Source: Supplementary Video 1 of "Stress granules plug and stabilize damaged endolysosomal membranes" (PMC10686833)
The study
The authors damage endolysosomes in human cells, mainly macrophages derived from induced pluripotent stem cells (iPSDMs), and ask what stress granules, which are membraneless condensates of RNA and protein, do in the response. They combine live imaging with artificial vesicles, simulations and infection experiments.

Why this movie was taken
It is part of the first live description of the response. An iPSDM expresses G3BP1-GFP (magenta), a stress granule protein, and GAL-3-RFP (green), a cytosolic lectin that binds lysosomal glycans exposed only when the membrane is damaged. It is treated with 1 mM LLOMe, a compound that forms a membrane-disrupting polymer in lysosomes. Three stacked panels show the same cell: G3BP1 (top), GAL-3 (middle), merged (bottom). Images are maximum intensity projections of z-stacks, 20 s apart; the printed counter (0001 to 0050) appears to be the frame number. When LLOMe was added relative to the first frame is not certain. Scale bar 10 µm.

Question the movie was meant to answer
Do the distributions of G3BP1 and GAL-3 change during LLOMe treatment, and if so when, where and in what relation to each other?

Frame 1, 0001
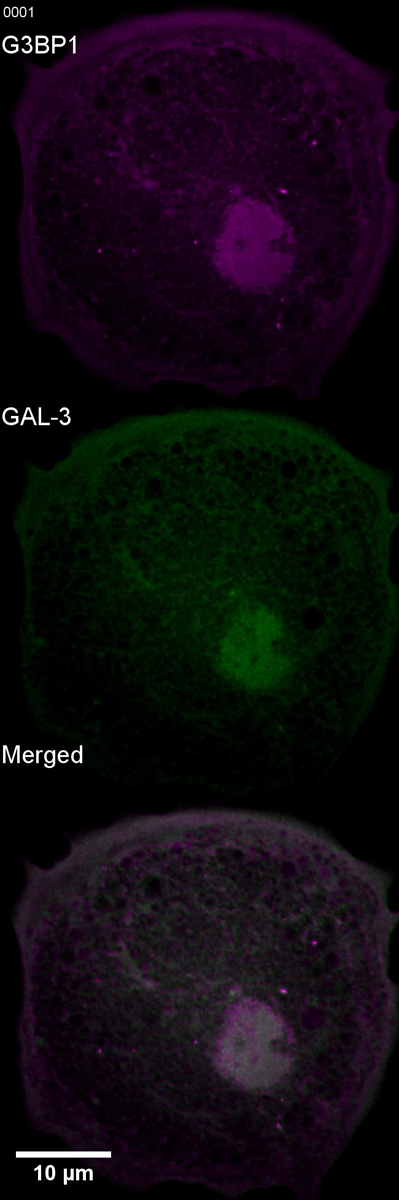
The macrophage is a digestive cell, and its many endolysosomes hold acid and hydrolases behind a membrane whose inner face is coated with glycans. GAL-3, a cytosolic lectin, cannot reach those glycans while the membrane is whole, so its reporter should gather on an organelle only after a breach. G3BP1 is an RNA-binding protein that in other stressed cells condenses with untranslated mRNA into stress granules, typically when translation initiation stalls and free RNA accumulates. LLOMe is processed inside lysosomes into a membrane-disrupting polymer, so the experiment asks whether damage at these organelles triggers G3BP1 condensation, and whether it happens beside them.

At present the cell looks largely undamaged. GAL-3 is diffuse through cytoplasm and nucleus, with no obvious rings or clusters of bright puncta; one faint speck just above the nucleus, beside weak G3BP1, could be an old damaged organelle or autofluorescent lysosomal material. Round vesicles, abundant toward the periphery, exclude both proteins and are probably vacuoles or endolysosomes, though no marker identifies them. G3BP1 is also mostly dispersed, with a strong nuclear signal that may partly reflect the expressed fusion protein. A few small, brighter G3BP1 puncta already exist without comparable GAL-3, so they could be pre-existing assemblies or reporter aggregates rather than a damage response.

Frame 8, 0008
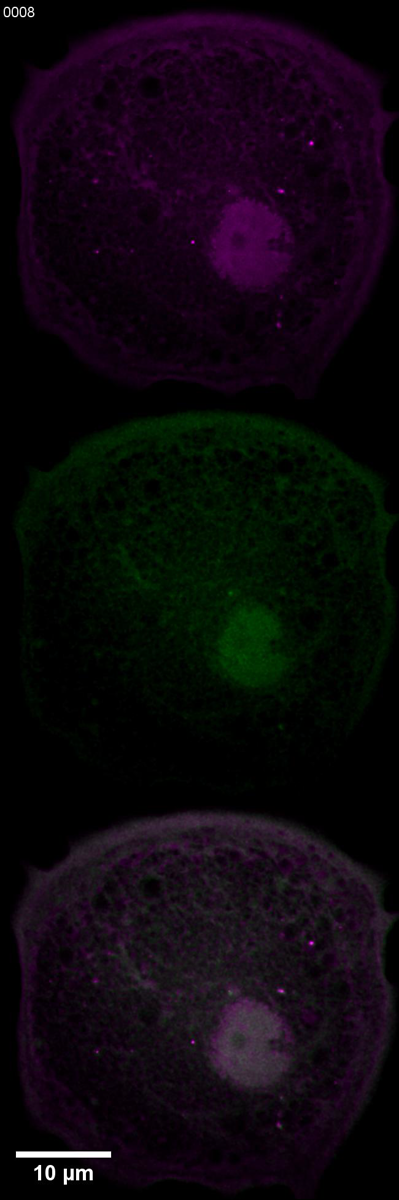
Over these seven intervals, about 140 s, the macrophage shows no detectable damage response. GAL-3 stays dispersed in cytoplasm and nucleus, and no vesicle acquires a ring or bright punctum, so any breach is absent, too small to expose enough glycan, or not yet reached by LLOMe, whose time of addition is uncertain. If the drug is already present, a lag would be expected, because it must enter the endolysosomes and be polymerised by cathepsin C before it harms the membrane.

G3BP1 has not begun to condense more widely either. The few puncta near the nucleus largely persist in place, and one beside it looks a little sharper, probably from focus or small movements. Their persistence without GAL-3 favours assemblies that predate the damage. The slight overall dimming of GAL-3, with no matching accumulation on organelles, is more likely bleaching than recruitment. The vesicle-rich periphery also keeps its organisation, with no obvious swelling or collapse.

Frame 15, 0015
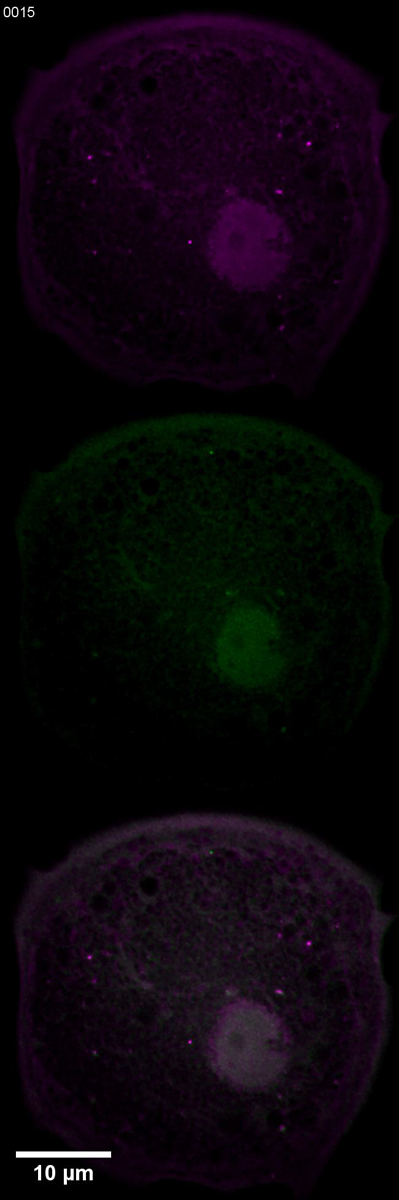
The macrophage still shows no broad damage response, though the first small changes may be appearing. GAL-3 remains mostly dispersed, but a tiny punctum has appeared in the vesicle-rich cytoplasm near the upper cell margin. If it persists, it could be a first breached endolysosome. Seen only at the end of this interval, it is a candidate rather than an established event. It has no obvious G3BP1 partner.

G3BP1 has become more concentrated at two sites, without clear GAL-3 at either. One, in the peripheral cytoplasm on the side away from the nucleus, brightens from 0009 and levels off by about 0012; the other, fainter, gains signal more slowly among the peripheral vacuoles on the nuclear side. These may be early local condensation, perhaps at lesions too small to expose glycan, or existing assemblies coming into view. The older puncta hold their positions, including one among intact-looking vesicles, and their number does not rise otherwise, so this is not yet a cell-wide stress granule response.

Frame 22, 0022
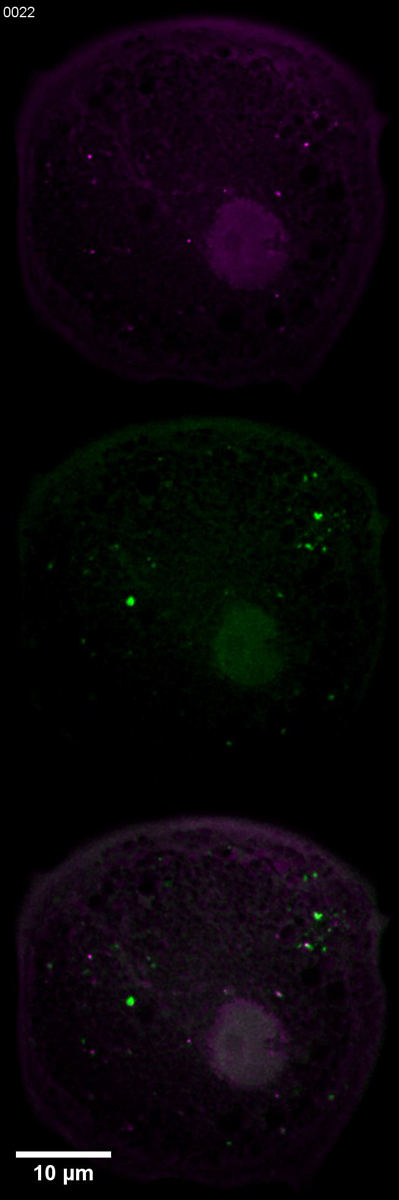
The macrophage's endolysosomes have begun to breach, and cytosolic GAL-3 is now binding their exposed luminal glycans. The first clear site lights up at 0017 in the cytoplasm away from the nucleus and brightens steadily, as expected if more lectin binds as glycan becomes accessible. At 0018 a cluster of nearly 30 tiny puncta flares among the vacuoles on the nuclear side of the cell, but about half fade by 0022, as do the candidate near the upper margin and a spot that lit at the lower margin at 0019. Brief lesions may be resealing, or small organelles may be leaving focus. GAL-3 also gathers at two older G3BP1 puncta, one beside the nucleus, transiently, and one within the cluster. Most vesicles still exclude GAL-3, probably because LLOMe uptake and cathepsin C activity vary.

G3BP1 starts to condense at 0022, and only at a few places. New signal appears on a large vesicle in the cluster, just where a bright GAL-3 spot marks its breach, and beside a small peripheral vesicle on the opposite side that began to gain GAL-3 one frame earlier. The first isolated site still lacks G3BP1 after five frames. Detectable damage thus precedes G3BP1 condensation across the cell, though at these two vesicles the proteins arrive almost together.

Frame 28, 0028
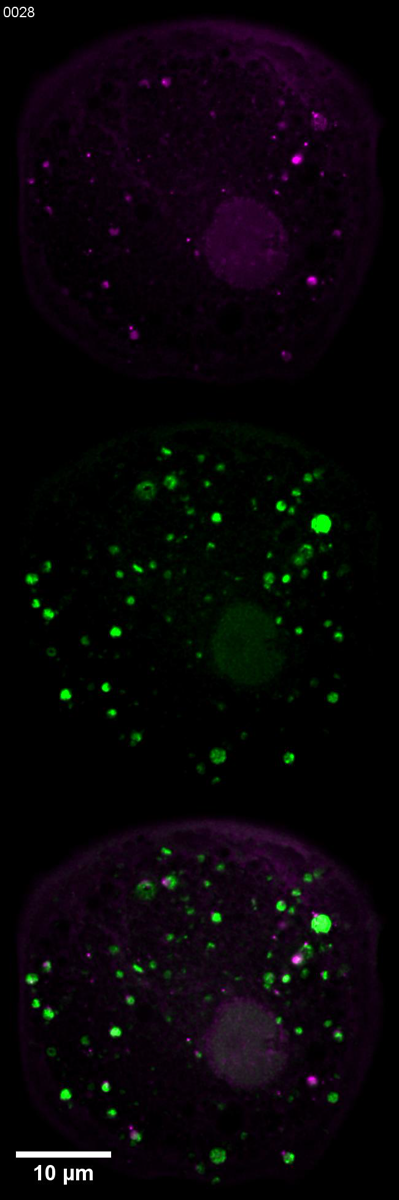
The macrophage has passed from scattered breaches to widespread endolysosomal damage, and G3BP1 is now condensing, often beside damaged organelles. Bright GAL-3 sites rise from about 20 to 70 in 120 s. On the largest vesicle GAL-3 spreads from a small spot at 0022 to patches at 0023 and most of the profile by 0025, as more glycan becomes accessible. Diffuse cytoplasmic GAL-3 falls faster than its earlier bleaching, so the cytosolic pool is being drawn onto organelles. The first isolated site gains a G3BP1 condensate nearby from 0024, then dims after 0026, through lectin redistribution, repair or movement out of focus.

New G3BP1 puncta grow from 0023 and multiply from 0025. Most touch or overlap GAL-3 vesicles that lit up in the same frame or a few frames earlier. Beside the nucleus, GAL-3 appears faintly at 0025; a bright condensate forms against it at 0026, and GAL-3 then weakens while G3BP1 grows. The order is not fixed: at 0027 G3BP1 begins to gather at the edge of a large vacuole that still excludes GAL-3. Many GAL-3 vesicles nearly as bright as the largest show no G3BP1, which makes bleed-through an unlikely source. Such rapid, local condensation suggests a cue from the breach, perhaps leaking acid, although stalled translation could also contribute; in other cells, calcium leaking from damaged lysosomes drives stress granules through eIF2α (PMC11649789).

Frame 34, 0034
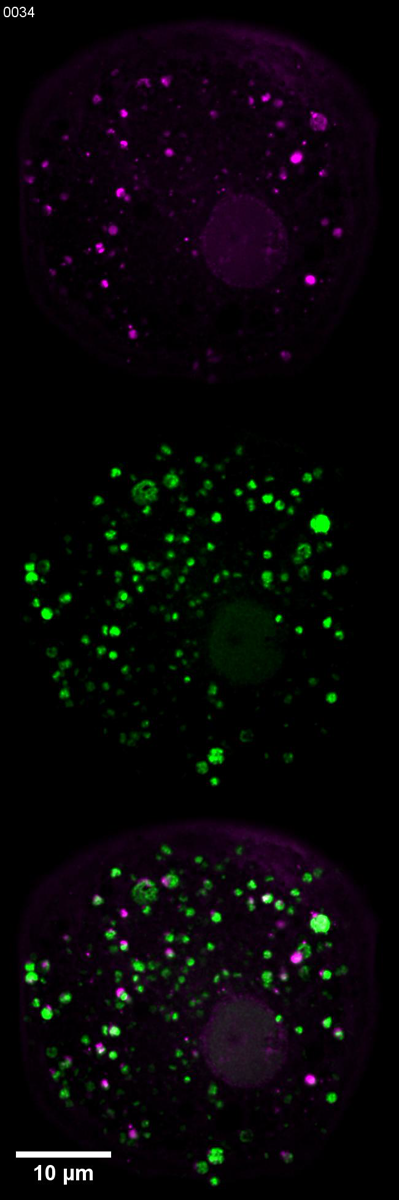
The macrophage's endolysosomes continue to fail, and damage now reaches the central and perinuclear cytoplasm. Over about 120 s, bright GAL-3 sites nearly double, from about 70 to 140, as many small organelles light up between the nucleus and the far periphery, most of them in the first 60 to 80 s. The nuclear GAL-3 pool fades at about its earlier pace, so bleaching is enough to explain it. Some lower peripheral vesicles lose GAL-3 signal while their G3BP1 remains, so labelling is not simply cumulative; repair, lectin redistribution or focal movement could explain that.

G3BP1 condensates double to nearly 80, with a second set in the newly damaged region away from the nucleus. Several appear from about 0030 beside or overlapping GAL-3 vesicles that lit up within roughly a frame or two, strengthening the case for a local cue from the breach. Yet about six in ten GAL-3 sites have no condensate beside them, so a breach alone does not guarantee a visible one. Earlier condensates persist nearly in place, perhaps held by contact with the damaged membrane; the bright one beside the nucleus keeps a weak GAL-3 patch on one side. The condensate at the edge of the large vacuole keeps growing although the vacuole still excludes GAL-3, so G3BP1 may respond to a leak too small to expose glycan, or belong to a neighbouring organelle.

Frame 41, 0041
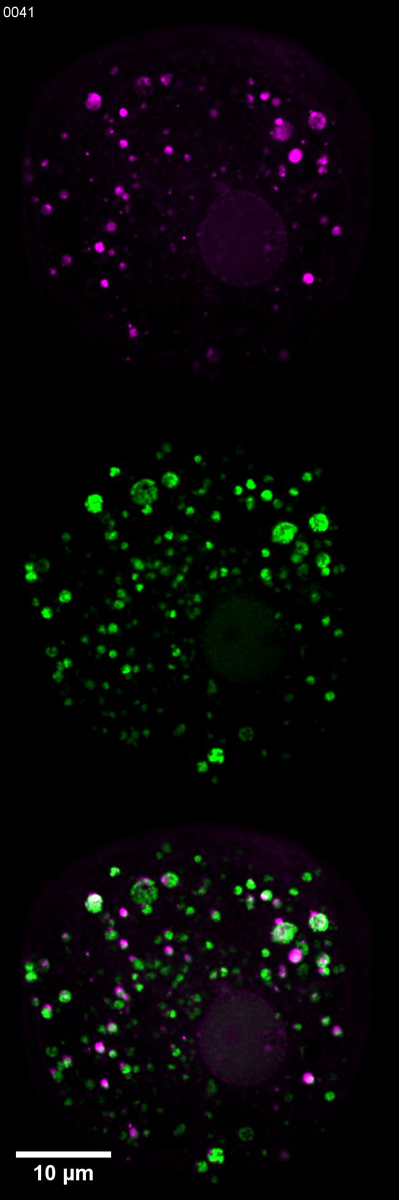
The macrophage's damage wave has slowed, with bright GAL-3 sites steady at about 140, but some large endolysosomes are only now failing. One near the upper margin, away from the nucleus, carries a small GAL-3 spot at 0034, patchy labelling at 0035 and dense signal by 0041. Another, the large vacuole between the nucleus and the opposite margin, is faint at 0037 and covered by 0039, so lectin gains access within about 40 s. Late failure may reflect slower LLOMe polymerisation, or repair that held until then.

The two differ in order. On the first, G3BP1 and GAL-3 appear in the same frame. On the second, the condensate at its edge had been growing for about 200 s and was bright at 0036, before any clear GAL-3; once GAL-3 enters, G3BP1 spreads from that edge into a patchy coat over the next few frames. G3BP1 may thus have marked a small leak before the membrane opened wide enough for lectin. In HeLa cells, other damage responders reach lysosomes minutes before GAL-3 (PMC10481663). Overlap with a neighbouring organelle is the alternative. Similarly bright GAL-3 vesicles elsewhere show no G3BP1, so bleed-through is unlikely, and the local coupling argues against a purely cell-wide trigger.

Almost all earlier condensates persist, suggesting stable assemblies, whereas roughly a fifth of GAL-3 sites lose more than half their signal through repair, lectin release or movement. The condensate beside the nucleus does the opposite, regaining GAL-3.

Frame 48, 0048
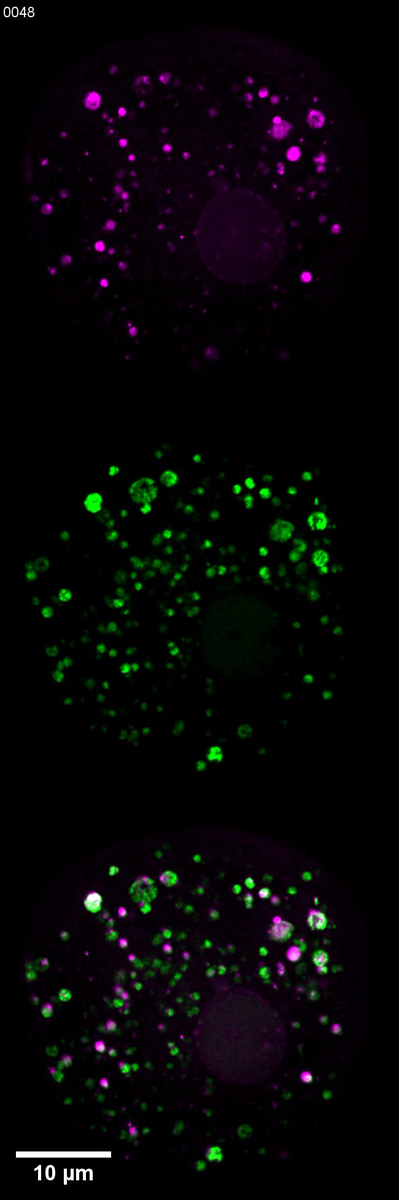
The macrophage's damage has reached a near-plateau: almost no further endolysosomes fail clearly over these roughly 140 s, but G3BP1 keeps accumulating in the condensates already present. The area of bright condensate grows by about a fifth despite bleaching, and the late-failing endolysosome near the upper margin gains about a quarter more G3BP1. Condensates stay beside the organelles where they formed, possibly held by contact with damaged membrane; whether they seal or support it cannot be read from this movie.

The large, late-failing endolysosome between the nucleus and the nearby cell margin now loses GAL-3. Its label is dense until about 0043, then falls by about 40% by 0048, while its patchy G3BP1 coat and the condensate at its edge barely change. A neighbouring vesicle loses only about 15% over the same frames, close to the expected bleaching, so bleaching alone is unlikely; lectin release, glycan loss or partial repair are possible. This divergence argues against bleed-through as the main source of G3BP1 signal there. G3BP1 evidently does not require continued strong GAL-3 to stay.

Elsewhere, most GAL-3 organelles remain labelled, and the slight general dimming is probably bleaching, so widespread recovery is not apparent.

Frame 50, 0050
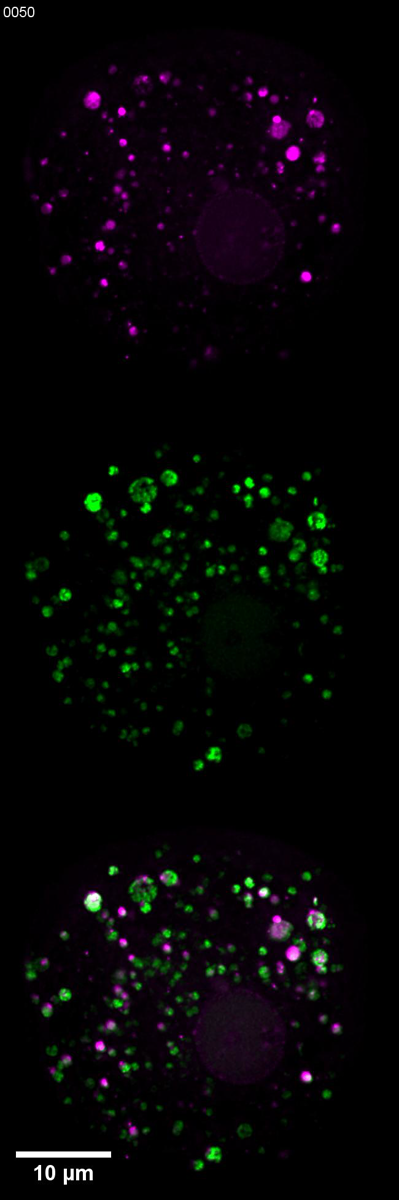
The macrophage holds its plateau through these last 40 s: no endolysosome clearly begins to bind GAL-3, and no G3BP1 condensate clearly forms or dissolves. On the large late-failing endolysosome, G3BP1 and its edge condensate remain while GAL-3 weakens further, so the divergence seen earlier continues. The dimming of both reporters elsewhere comes mostly in a single step at 0050, more likely a focus or imaging change than recovery.

Over the whole movie, GAL-3 reports the first clear breaches at about 0017, and new G3BP1 condensation beside damaged organelles follows from 0022. On individual organelles most new condensates appear in the same frame as GAL-3 or within two frames after it, some lag longer, and a few, notably the one at the edge of the late-failing endolysosome, come first. That supports a local cue from the breach, although its nature remains untested here. Many damaged organelles never gain bright G3BP1, and projections cannot prove membrane contact. The lasting condensates could help stabilise ruptured membranes, but showing that would require removing G3BP1 and measuring leakage or repair.

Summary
Macrophage endolysosomes keep acid, hydrolases and luminal glycans behind their membrane. LLOMe polymerises inside them and breaches it; cytosolic GAL-3 then binds the glycans, while G3BP1 can condense with RNA. At 20 s per frame, GAL-3 stays mostly diffuse, with only faint specks, for about the first 5 min, and the few G3BP1 puncta predate detectable damage. Clear breaches begin at 0017 (about 5.3 min), some of them transient, and become widespread by 0028 (9 min). New G3BP1 condensates appear beside damaged organelles from 0022 (7 min). Damage reaches central cytoplasm by 0034 (11 min), and some large endolysosomes fail only around 0034 to 0039; one gains both proteins together, another carries a condensate at its edge for about 200 s before GAL-3 appears. From 0041 to 0050 (13 to 16 min) GAL-3 labelling reaches a plateau, while G3BP1 keeps accumulating until about 0048. Both diffuse pools bleach from the start; the cytoplasmic GAL-3 pool falls faster once damage spreads, as expected from recruitment. Such condensates could stabilise torn membranes, but this movie does not test that.

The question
Yes, both distributions change, and the movie shows this clearly for one cell. GAL-3 moves from diffuse to vesicles from 0017, widely by 0028; G3BP1 condenses from 0022, and more fully by 0041. About 70% of condensates lie within 0.6 µm of a GAL-3 site from 0031 on, against under 20% by chance, and almost all persist to 0050. GAL-3 leads across the cell; on single organelles G3BP1 most often follows within 0 to 40 s, sometimes later, and in a few cases comes first. Overlap is incomplete: about half of GAL-3 sites have no condensate beside them at the end. Projections cannot prove contact, and without a LLOMe addition time or untreated cell, delay from treatment and causation remain open.

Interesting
1. On one large endolysosome, a G3BP1 condensate grows at the edge from 0027, ten frames before GAL-3 appears at 0037, and G3BP1 then spreads from it. A second macrophage in the same study shows a condensate before GAL-3 spreads on the vesicle beneath. G3BP1 may sense leaks too small to expose glycans to GAL-3, or the condensate may belong to a neighbour. The order is clear, the cause uncertain; test with faster 3D imaging and a luminal pH sensor.

2. On the same endolysosome, GAL-3 falls by about 40% between 0043 and 0048 while G3BP1 remains. Condensates may outlast exposed glycan, perhaps during repair. The divergence is clear, the meaning uncertain; test with dye-leakage and reacidification assays, with and without G3BP1.

3. Many damaged organelles never gain bright G3BP1, suggesting that breach size, organelle type or local RNA sets a threshold. GAL-3 itself might contribute, since in other cells it restrains the signalling that induces stress granules (PMC11649789). The heterogeneity is fairly certain, the cause unknown; compare G3BP1 with ESCRT, LAMP1, pH and RNA markers on individual organelles.

